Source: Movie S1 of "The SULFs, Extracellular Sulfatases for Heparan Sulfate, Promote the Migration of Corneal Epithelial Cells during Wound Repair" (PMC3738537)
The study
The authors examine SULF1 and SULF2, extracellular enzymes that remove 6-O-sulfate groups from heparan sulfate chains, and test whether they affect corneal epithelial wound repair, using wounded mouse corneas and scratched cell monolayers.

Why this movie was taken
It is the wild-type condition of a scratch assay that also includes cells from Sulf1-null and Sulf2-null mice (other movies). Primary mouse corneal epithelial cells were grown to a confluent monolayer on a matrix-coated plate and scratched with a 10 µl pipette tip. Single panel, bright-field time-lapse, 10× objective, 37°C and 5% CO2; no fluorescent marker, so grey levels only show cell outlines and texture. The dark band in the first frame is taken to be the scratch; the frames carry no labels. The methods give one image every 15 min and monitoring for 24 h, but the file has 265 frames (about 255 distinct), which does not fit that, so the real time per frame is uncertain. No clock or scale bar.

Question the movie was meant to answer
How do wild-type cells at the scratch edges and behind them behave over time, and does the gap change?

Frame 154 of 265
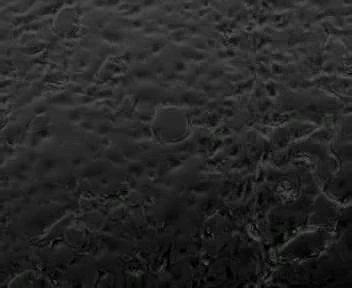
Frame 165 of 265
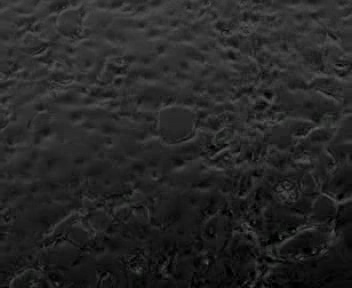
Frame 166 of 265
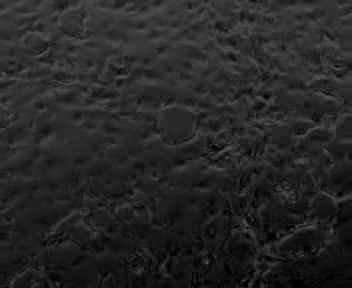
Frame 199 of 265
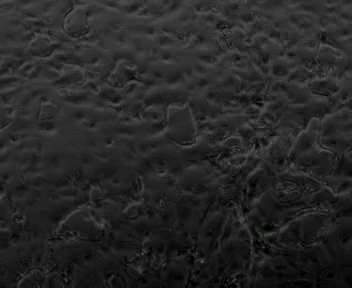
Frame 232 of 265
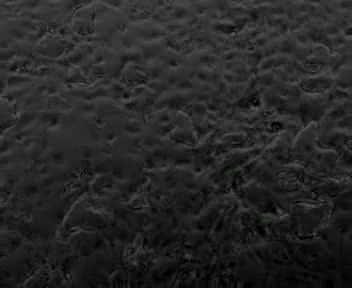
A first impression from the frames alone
The closed layer reorganises into seam-parallel flow and partly reverses direction instead of stopping. Seen: the lane is filled by about frame 145, yet every later new picture shows motion. At first both sheets converge on the join. By frames 166-199 cells along the lower join slip along it toward the middle, and some are carried back into the left-hand sheet while deep left-hand cells still creep forward. From about frame 241 upper-join cells, which had been sliding down, move upward with the rest. Neighbouring regions differ in speed and direction, so this is not stage drift. Known: contact between fronts usually suppresses forward protrusion, and confluent epithelia can still swirl. Inference: forward movement may be redirected into shear at the join, possibly as part of a larger vortex (forward low in the left-hand sheet, up along the join, back into the left-hand sheet). Residual polarity, unequal pressure from the two sheets, or an off-screen free edge could each drive it. A closure-time endpoint would miss this phase, which could differ between genotypes.

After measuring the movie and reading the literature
Closed corneal scratch keeps flowing along its join
In one filmed wild-type corneal scratch the cells did not settle after the gap closed: tissue at the join slid along it, and a backward-moving front spread from the join into the left-hand sheet.

First, what is missing or went against the reading. There is no unwounded control, no replicate field and no force data. Join flow exceeds all pre-closure motion in only 1 of 3 primary mouse movies, the wild type.

The first reader said that the closed wild-type scratch reorganises rather than stopping. In that field the pixels agree. The file holds 53 real pictures, each shown for five frames. Velocimetry on settled pictures recovered a known shift, matched independent optical flow (r>=0.99) and survived a larger window and longer lag.

Until the gap closes near frame 145, the left sheet advances almost purely toward it. Afterwards the lower join slides upward: -0.09 px per picture before closure, -1.64 at frames 185-225. The left front beside it goes from +2.19 to -1.02, while cells farther back still creep forward at +0.55. At first the two halves of the join converge on the middle; from about frame 215 the upper half turns upward too. A quiet upper-left corner excludes drift.

Three parts of the description change. The reversal is a front: in the lower half it travels back from x=241 to x=102, about 7 px per picture. The sliding is a broad band that includes the right-hand sheet, and a vortex is not shown. Mean speed falls by about 30%, so motion is partly lost, not only redirected.

A backward front appears in 3 of 3 height bands in wild type and Sulf2-null, 1 of 3 in Sulf1-null, and 0 of 3 in the human THCE control, which has only about ten pictures after closure. In all three primary movies the join outruns deep-left tissue after closure, but in Sulf2-null the right sheet was already moving upward, and in Sulf1-null lower-join flow preceded closure. No genotype claim is possible.

The best reading for this field (about 0.5) is that contact ends forward drive, reversal spreads back, and the squeezed join yields along its length. Timing and direction are seen; cause, forces and linkage are untested. Ordinary confluent flow is the main rival; zippering probably helps at onset.

The paper reports only edge speed and gap remaining. Colliding MDCK sheets are known to reverse after contact (PMC9276766). What is left as new is the sliding along the join in one corneal field: a new case of a known kind.

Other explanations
1. Ordinary large-scale flow of a confluent primary sheet, not caused by the join (0.25). For: pre-closure motion along the scratch axis is as fast in S2 and S3; the late upward motion covers much of the right and lower wild-type field. Against: in wild type the fastest band lies at the join and starts at closure. No unwounded control.
2. Zippering toward the last open stretch as main cause (0.15; likely contributes at onset). For: first wild-type join flow converges on the middle; in S2 the pulse rises while the top is open. Against: wild-type lower-join flow peaks at 185-225, 8 or more pictures after the gap has gone.
3. Pull from an off-screen free edge (0.07): untestable in one field; the late shared upward motion would fit.
4. Contracting edge cable or strings of join-aligned cells (0.03): elongated cells lie along the join in S2 and S3; no actin label.
5. Drift, compression or duplicate frames: rejected.

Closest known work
PMC9276766 (opened, passages; Heinrich 2022, MDCK and MCF10A tissue collisions) is nearest. Same: in identical sheets cells near the boundary reverse shortly after collision, convergent flow becoming divergent; MCF10A meeting MCF7 reverses from the boundary progressively inward. Differs: velocity analysed along the collision axis; the passages read report no flow along a straight two-tissue join; not corneal, not scratch. Left as new: the along-join sliding, seen clearly in one corneal field.
Rodriguez-Franco 2017 (not opened; cited in PMC9276766 and PMC7757824): deformation waves long after collision at repulsive boundaries.
PMC7757824 (opened, passages): collision of unlike sheets; swirls in spreading; common interface velocity.
PMC6131553 (abstract only): unwounded keratinocyte sheets show millimetre-scale coordinated migration.
PMC7075903 (abstract only): motility plus sheet elasticity gives swirl-like correlations.
PMC8064576 (opened, keyword passages): endothelial scratch closure; no post-closure flow returned.

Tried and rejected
Stage drift; compression artefacts (two estimators, lag 2, larger window); closed vortex (vorticity little changed); slip confined to the join; automatic gap width from texture (failed in S2, whose flat cells read as gap, so S2 closure was judged by eye); genotype claim (one movie each); S4 as a strict negative (about 10 pictures after closure; its lower-band front fit is -5.2 px/picture at R2 0.36, so noisy rather than clean; upper-join V +0.37); straight-line front fits in S2 upper and middle bands (-9.1 at R2 0.30, +0.2 at R2 0.02); a claim that join flow exceeds pre-closure motion in all primary movies (holds in 1 of 3).

